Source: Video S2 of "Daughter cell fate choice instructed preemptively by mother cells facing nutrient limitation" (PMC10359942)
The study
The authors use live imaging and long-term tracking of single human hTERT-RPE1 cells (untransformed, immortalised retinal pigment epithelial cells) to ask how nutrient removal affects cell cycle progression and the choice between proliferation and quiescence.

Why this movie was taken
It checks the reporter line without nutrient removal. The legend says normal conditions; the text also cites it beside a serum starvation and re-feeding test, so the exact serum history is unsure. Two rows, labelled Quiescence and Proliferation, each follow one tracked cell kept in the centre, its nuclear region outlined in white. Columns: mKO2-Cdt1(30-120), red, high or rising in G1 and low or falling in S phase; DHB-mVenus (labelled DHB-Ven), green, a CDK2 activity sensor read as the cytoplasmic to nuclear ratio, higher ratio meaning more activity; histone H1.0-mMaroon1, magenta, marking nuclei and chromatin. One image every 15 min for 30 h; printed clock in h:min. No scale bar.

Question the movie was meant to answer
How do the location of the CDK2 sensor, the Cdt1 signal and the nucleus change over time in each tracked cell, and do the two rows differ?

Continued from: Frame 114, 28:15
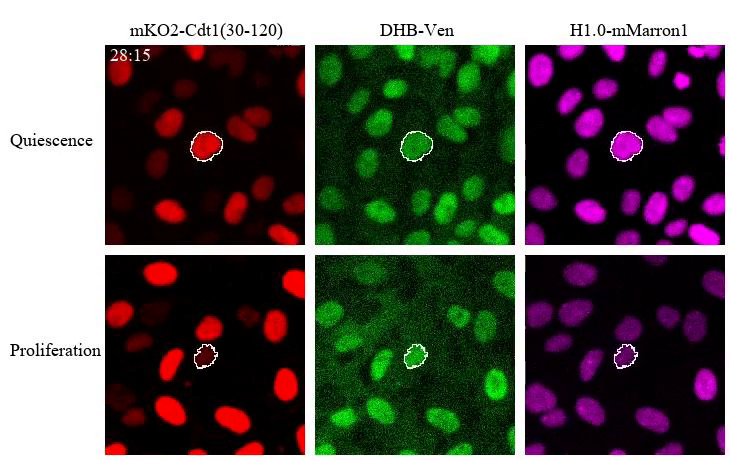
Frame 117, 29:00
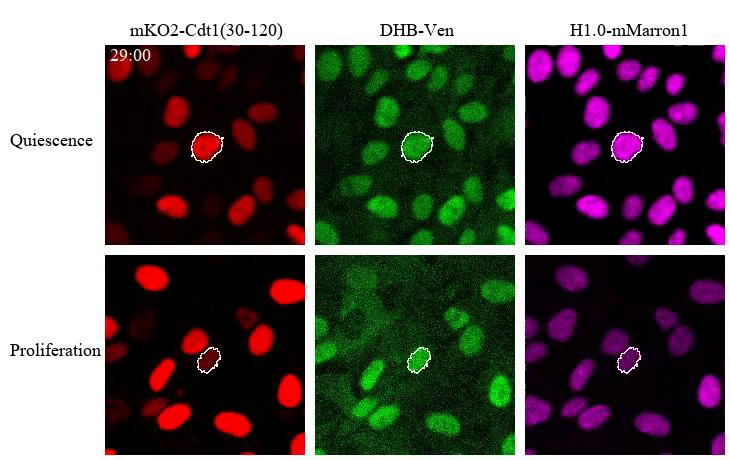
The tracked proliferation daughter stays in low-CDK2 G1 nearly four hours after its mother's metaphase, and it is clearly accumulating Cdt1. DHB is still strongly nuclear, so CDK2 remains too low to drive export, while Cdt1 reaches about twice its level at 26:45; nuclei that had already cleared Cdt1 stay dark, so this is real accumulation. Its fate remains open, because both a future S phase and quiescence begin this way. The Cdt1-rich neighbour migrates until its nucleus touches this one by 29:00, yet each keeps its own state: the neighbour shows almost no nuclear DHB while its Cdt1 stays strong. Cdt1 destruction still lags CDK2 activation there, so that cell is probably in late G1, not yet clearing the fragment.

Near the edge of the quiescence cell's field, a daughter of the recent mitosis rebuilds its interphase nucleus. Its compact chromatin at 28:15 loosens into a small, Cdt1-poor oval by 28:45–29:00, with modest DHB returning to it, probably as the envelope re-forms and CDK activity falls. The quiescence cell keeps strong Cdt1 and strongly nuclear DHB, so its arrest continues.

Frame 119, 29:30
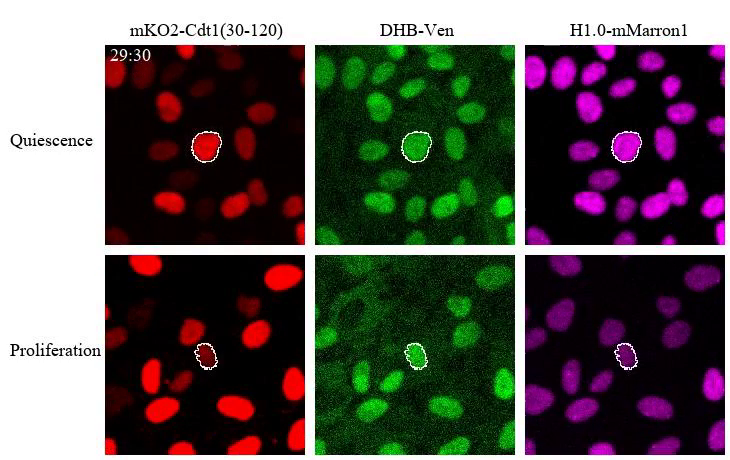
The Cdt1-rich neighbour touching the proliferation daughter has probably begun S phase, completing the sequence anticipated in the last notes. Its Cdt1 dims step by step from 29:00 to 29:30 while other Cdt1-rich nuclei stay bright, so the loss belongs to this cell. DHB was already missing from its nucleus at least 1.5 h earlier. CDK2 activity therefore preceded Cdt1 loss, as in the cells followed earlier in this row, probably because SCF-Skp2 clears the fragment only once cyclin–CDK has marked it. DNA synthesis itself is not labelled.

The tracked daughter, just over four hours after metaphase, keeps DHB strongly nuclear while its Cdt1 continues to climb, the opposite direction to its neighbour. It therefore still looks like G1 with its fate open; contact with a cell probably entering S phase has not visibly shifted its CDK2 state.

The quiescence cell keeps strong Cdt1 and strongly nuclear DHB, so this nucleus has held CDK2 low for the more than 23 h it has carried the outline.

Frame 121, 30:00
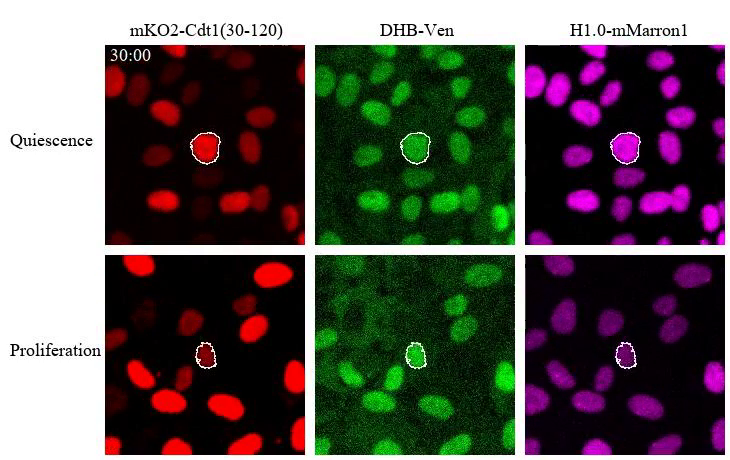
The Cdt1-rich neighbour continues to clear its Cdt1, strengthening the case for S-phase entry: its signal drops again by 29:45 and 30:00, to about half its level at 29:00, while other nuclei in the same field stay bright and its own nucleus still lacks DHB. It also moves away from the tracked proliferation daughter. Nearly five hours after metaphase, that daughter keeps DHB strongly nuclear, and its Cdt1 has nearly tripled since 26:45, as has probably happened in its sister, so it is in G1 with low CDK2 activity and an undecided fate.

The quiescence cell ends with strong Cdt1, nuclear DHB and intact interphase chromatin. Neither nucleus followed in this row clearly activated CDK2 or divided, and the one outlined from 06:00 held this state for 24 h although neighbours divided, so its arrest is not a culture-wide block. The rows differ as the reporters predict, but whether this arrest is reversible quiescence is untested here. Neither row follows one continuous lineage: the outline changes cells at 06:00 in the quiescence row, and at 05:30 and 11:45 in the proliferation row.

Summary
After mitosis, an RPE1 cell either builds up CDK2 activity, which drives DHB out of the nucleus and precedes Cdt1 destruction, or holds CDK2 low and keeps both reporters nuclear. Both rows began with low CDK2 and little Cdt1, probably in early G1. The proliferation row joins three cells. In the first, nuclear DHB faded by 02:30–03:00 and Cdt1 peaked at 03:45–04:00, then fell. At 05:30 the outline almost certainly passed to a touching Cdt1-rich neighbour, which lost Cdt1 by about 07:15, then excluded DHB, and divided around 13:00 after the outline had left it. From 11:45 a third cell was followed: DHB left its nucleus by 13:45–14:15, Cdt1 fell from 15:45 to 17:30, it excluded DHB until 24:45, reached metaphase at 25:15 and had divided by 25:30. Its daughter regained nuclear DHB by 26:15 and kept it to 30:00 while Cdt1 rose nearly threefold. The quiescence row joins two low-CDK2 cells, switching at 06:00; the second kept DHB nuclear for 24 h, accumulated Cdt1 and never condensed its chromatin, while neighbours divided around 22:45–23:00, 24:30–24:45 and 28:00–28:15.

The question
The movie answers this partly. The rows clearly differ: the quiescence row combines nuclear DHB with rising Cdt1 and an intact interphase nucleus (16:45, 24:30, 30:00), whereas the proliferation row excludes DHB, loses Cdt1 (16:45, 24:30), divides (25:15–25:30) and returns to nuclear DHB (27:15). At 00:00 the two look similar. Three limits remain. The outline changes cells, so a full cycle from one birth to the next division is never followed in one cell; the longest single tracks are 06:00–30:00 in the quiescence row and 11:45 to the division and its daughter in the proliferation row. Low CDK2 with high Cdt1 could be quiescence, a very long G1 or permanent arrest, because re-entry was not tested. So few cells, with uncertain serum history, cannot show how common each path is.

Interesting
1. CDK2 activation leads Cdt1 loss by about 2 h in two followed cells (DHB leaves by about 02:30 and 13:45; Cdt1 falls from about 04:15 and 15:45) and by at least 1.5 h in a neighbour. CDK2 may need to build up before SCF-Skp2 clears the fragment. Fairly confident of the order, not the cause. Test: add PCNA or EdU labelling and inhibit CDK2 or deplete Skp2.

2. Nuclei crowd both fields over time, roughly doubling in number, and by 30:00 many neighbours hold nuclear DHB and strong Cdt1. Density, used-up growth factors or light stress may favour low CDK2. Low to moderate confidence, since cells migrate through the fields. Test: vary plating density, medium exchange and light dose, and measure p21 and p27.

3. Cdt1 loss comes about 6.5 h before mitosis in one cell and 9 h in another. Other work gives S phase 7.6–10.1 h and G2 3.4–4.0 h across RPE1 and two other lines (PMC6423720), so the fragment may vanish well after replication starts. Moderately confident of the times, unsure of the explanation with two cells. Test: PCNA foci beside the Cdt1 reporter in many tracked cells.

